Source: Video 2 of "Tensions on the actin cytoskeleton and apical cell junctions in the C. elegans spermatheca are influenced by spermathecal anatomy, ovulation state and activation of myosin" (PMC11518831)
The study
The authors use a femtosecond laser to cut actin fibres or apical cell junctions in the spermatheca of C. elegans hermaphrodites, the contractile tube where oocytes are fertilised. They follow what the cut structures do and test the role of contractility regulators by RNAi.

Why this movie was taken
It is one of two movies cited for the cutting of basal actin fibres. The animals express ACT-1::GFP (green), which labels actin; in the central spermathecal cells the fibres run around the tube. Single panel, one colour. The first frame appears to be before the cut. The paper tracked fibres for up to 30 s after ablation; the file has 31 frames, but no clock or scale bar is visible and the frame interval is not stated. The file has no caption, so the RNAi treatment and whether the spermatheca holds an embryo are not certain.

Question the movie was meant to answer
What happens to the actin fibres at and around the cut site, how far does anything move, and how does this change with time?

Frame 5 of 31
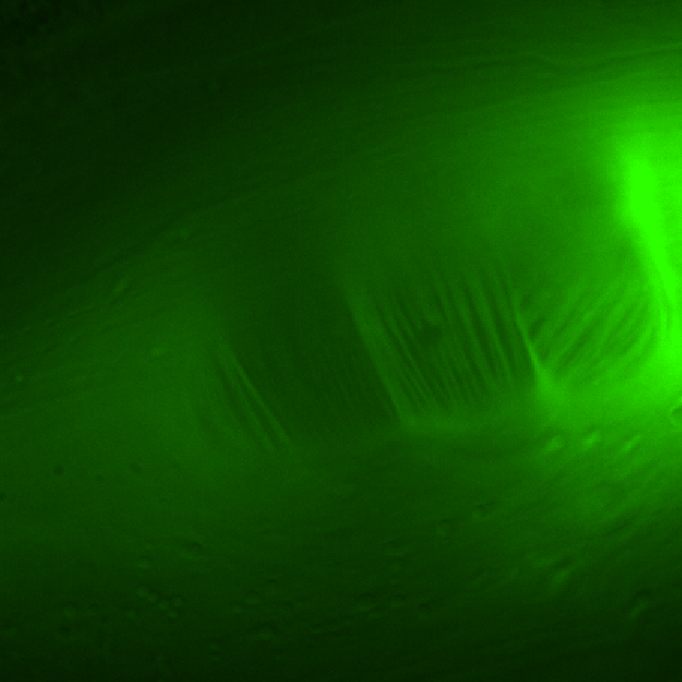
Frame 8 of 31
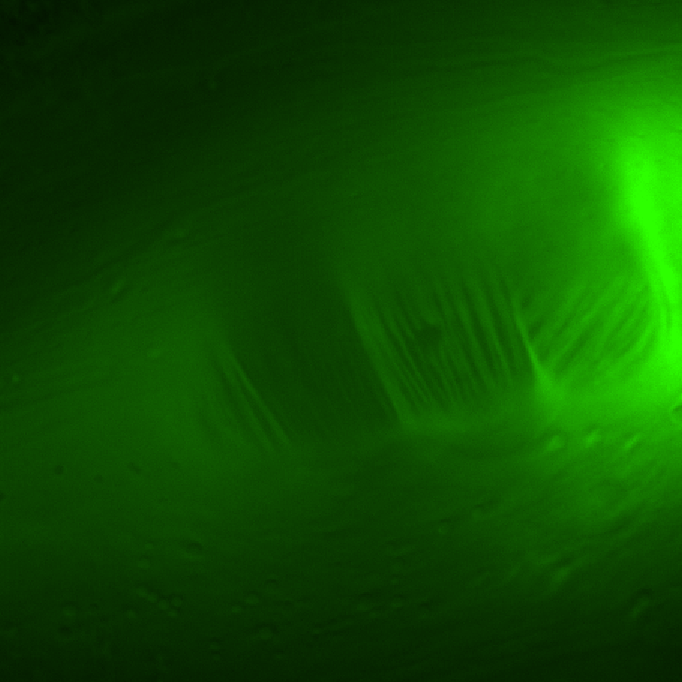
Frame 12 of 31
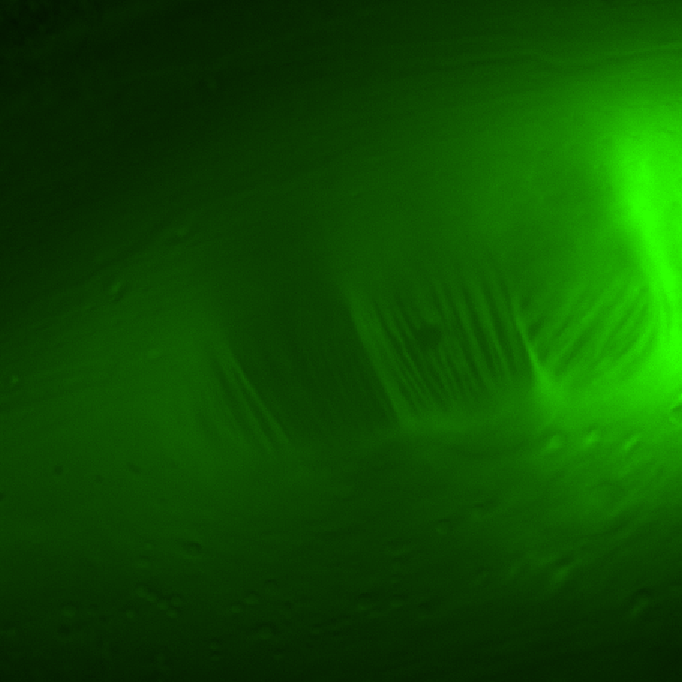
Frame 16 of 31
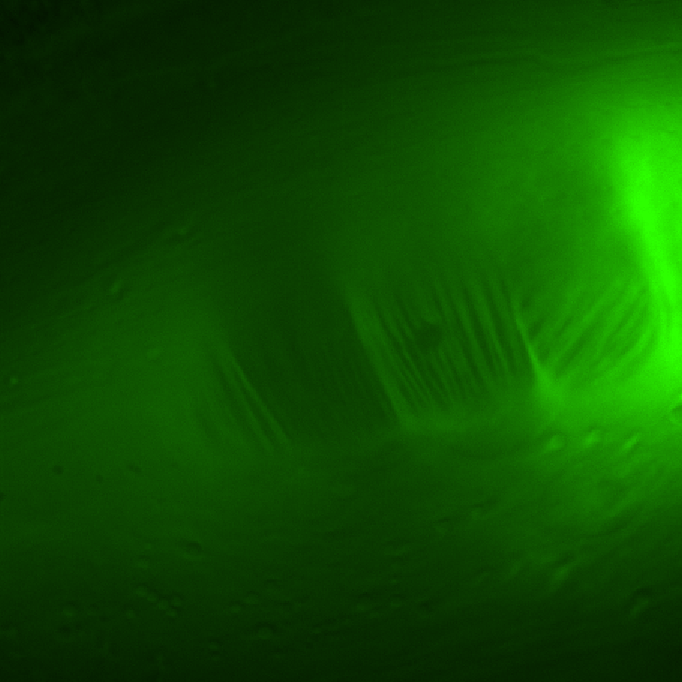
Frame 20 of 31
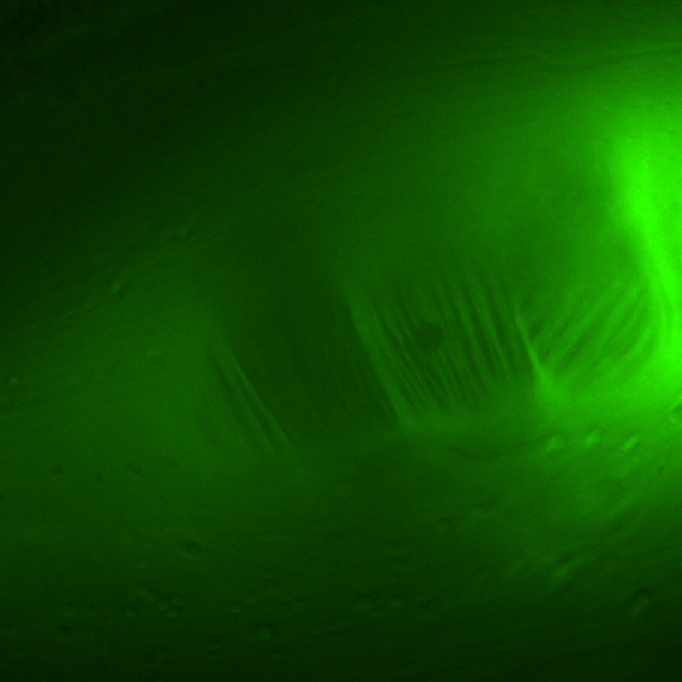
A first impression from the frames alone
The wound rounds up as a hole in a linked sheet instead of each cut bundle springing back alone. Frames: at frame 3 the gap is wider across the bundles than along them, with a smaller, fainter lobe on the side away from the bright border. By about frame 24 it is one compact, nearly round hole just over three bundle spacings each way. The cut ends form a common smooth edge, with no ragged ends or curled stumps visible at this resolution. Independent cables with different loads would be expected to retract by different amounts and leave an uneven, fibre-aligned slot. Inference: the bundles may sit in a crosslinked cortical mesh or be bonded to the basal surface, so the edge relaxes collectively. A round laser damage zone with blur, or slow actin loss at the rim, could give the same outline.

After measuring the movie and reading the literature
Laser hole grows, perhaps by losing rim actin
In one worm spermatheca cell, the gap made by cutting several actin bundles with a laser became a roughly round hole within about a frame and then grew slowly in all directions, with less movement of its surroundings than an elastic sheet should show, so rim actin may be disappearing instead of being pulled back.

The first reader saw a laser gap in the parallel basal actin bundles of a spermathecal cell round up into a smooth hole, and inferred a linked sheet. The decisive tests (fixed tissue, single-bundle cuts, another marker, crosslinker depletion) cannot be made from these files, so cause stays untested. Everything about growth below rests on one cell, the control occupied example of Fig 3B.

The shape is partly as described. At frame 3 the gap is about 16-18 px along the bundles and 22-23 across; one frame later the axes are nearly equal and remain so as both grow, to about 26 by 28 px at frames 21-25. Most rounding is therefore immediate and rests on one noisy, threshold-dependent frame. Enlargement continues to the last frame, from 427 px2 at frame 4 to 732 at frame 31. The rim is uneven, with a separate stump, and right-hand lanes open late.

Does the rim move or disappear? Late minus early is a dark ring without a bright partner, and the signal inside 24 px falls far more than in control discs. A synthetic opening that conserves signal fails one of two ways. If strain reaches 45 px, flanking bundles should shift 1.6 and 1.2 px, but they shift 0.5 and 0.3. If strain is confined to 30 px, the flank shift fits, but the rim should brighten and it dims. Mostly local loss of labelled actin, with a small mechanical part, is the best inference, at about 0.55. Against it: a small gain along the fibres could be displaced material, the texture test is noisy, and signal may leave focus.

For the first second the sheet idea is undecided. Flanks hardly move at the cut, but that match is poor. In Video1 a slit becomes a lens, widest in the middle, as a coupled layer would, yet a broad central bundle or uneven laser dose would do the same. Video1 does not clearly repeat the sideways growth (0 of 1), and only 1 of 3 RNAi stills in Fig S1 is nearly round.

The authors show the hole but not its shape analysis. They measured lesion centre expansion for multi-fibre cuts, excluded four slowly shortening animals, and raise depolymerisation. Cultured stress fibres that never plateau are likewise called depolymerising (PMC4559901), and cuts across fibres in worm epidermis open like an isotropic sheet (PMC5371431). What is left is modest: late sideways enlargement with little surrounding movement, in one cell.

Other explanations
1. Linked sheet relaxing collectively, about 0.2 for the late phase. For: compact outline; flank shift compatible with strain confined to ~30 px; lens-shaped opening in Video1. Against: missing rim brightening; and at the cut itself flanks move only -0.3 and +0.1 px with far controls moving as much or more (right strip match poor, r=0.70, so weak). In Video1 the early flank shift is -0.9 and +0.7 px, barely above its far controls (-0.2 to -0.6, +0.4 to +0.6). Its early phase remains undecided. 
2. Independent cables recoiling, about 0.15 as the main late cause. For: scalloped edge with separate stumps; long-range recoil along fibres would escape the flank test, and there is a small along-fibre gain. Against: cannot explain sideways growth or lanes opening late. 
3. Outline set by the laser damage zone plus blur, about 0.5 for the early shape and compatible with the favoured account. For: near full size at once. Against as sole cause: growth continues for 28 frames. 
4. Bleaching, focus or position change, about 0.1. Against: ring-localised change, stable floor and reference ring; the authors report no GFP recovery in 30 s.

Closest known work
PMC5371431 (opened), nearest for shape: laser cuts in the C. elegans embryonic epidermal actin cortex open as ellipses, and cuts across aligned fibres open like an isotropic sheet because fibres are destroyed locally. Same: animal, fibre-reinforced actin layer, opening shape. Differs: tissue; elastic equilibrium by ~10 s. 
PMC4559901 (opened at passages), nearest for slow growth: single stress fibres ablated in culture; length destroyed by the laser is separated from retraction, and fibres that never plateau are deemed depolymerising and excluded. Same: slow continued growth read as actin loss. Differs: single fibres, no sideways spread. 
PMC7877910 (opened at passages): cortical stress fibres; no ablation passage found. It cites Vignaud 2020 ('Stress fibres are embedded in a contractile cortical network'), not opened. Kelley 2020 on filamin anchoring known only through the source paper. 
Left as new: sideways enlargement of a multi-bundle wound with little surrounding movement, in 1 cell.

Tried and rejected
Difference-image segmentation of hole shape: thin stripe shifts join the mask. Absolute-threshold blobs: leak along dark gaps. Signal budget along the bundles: drift as large as the effect (centre minus side -29 within 55 px, real; -0.7 synthetic), not decisive. My first flank test used one strain range only; repeating it with shorter ranges showed that flank shift alone cannot exclude a locally strained sheet, so the claim was lowered. Video1 after about frame 19: position or focus change. Searches for lesion growth by disassembly gave nothing closer.

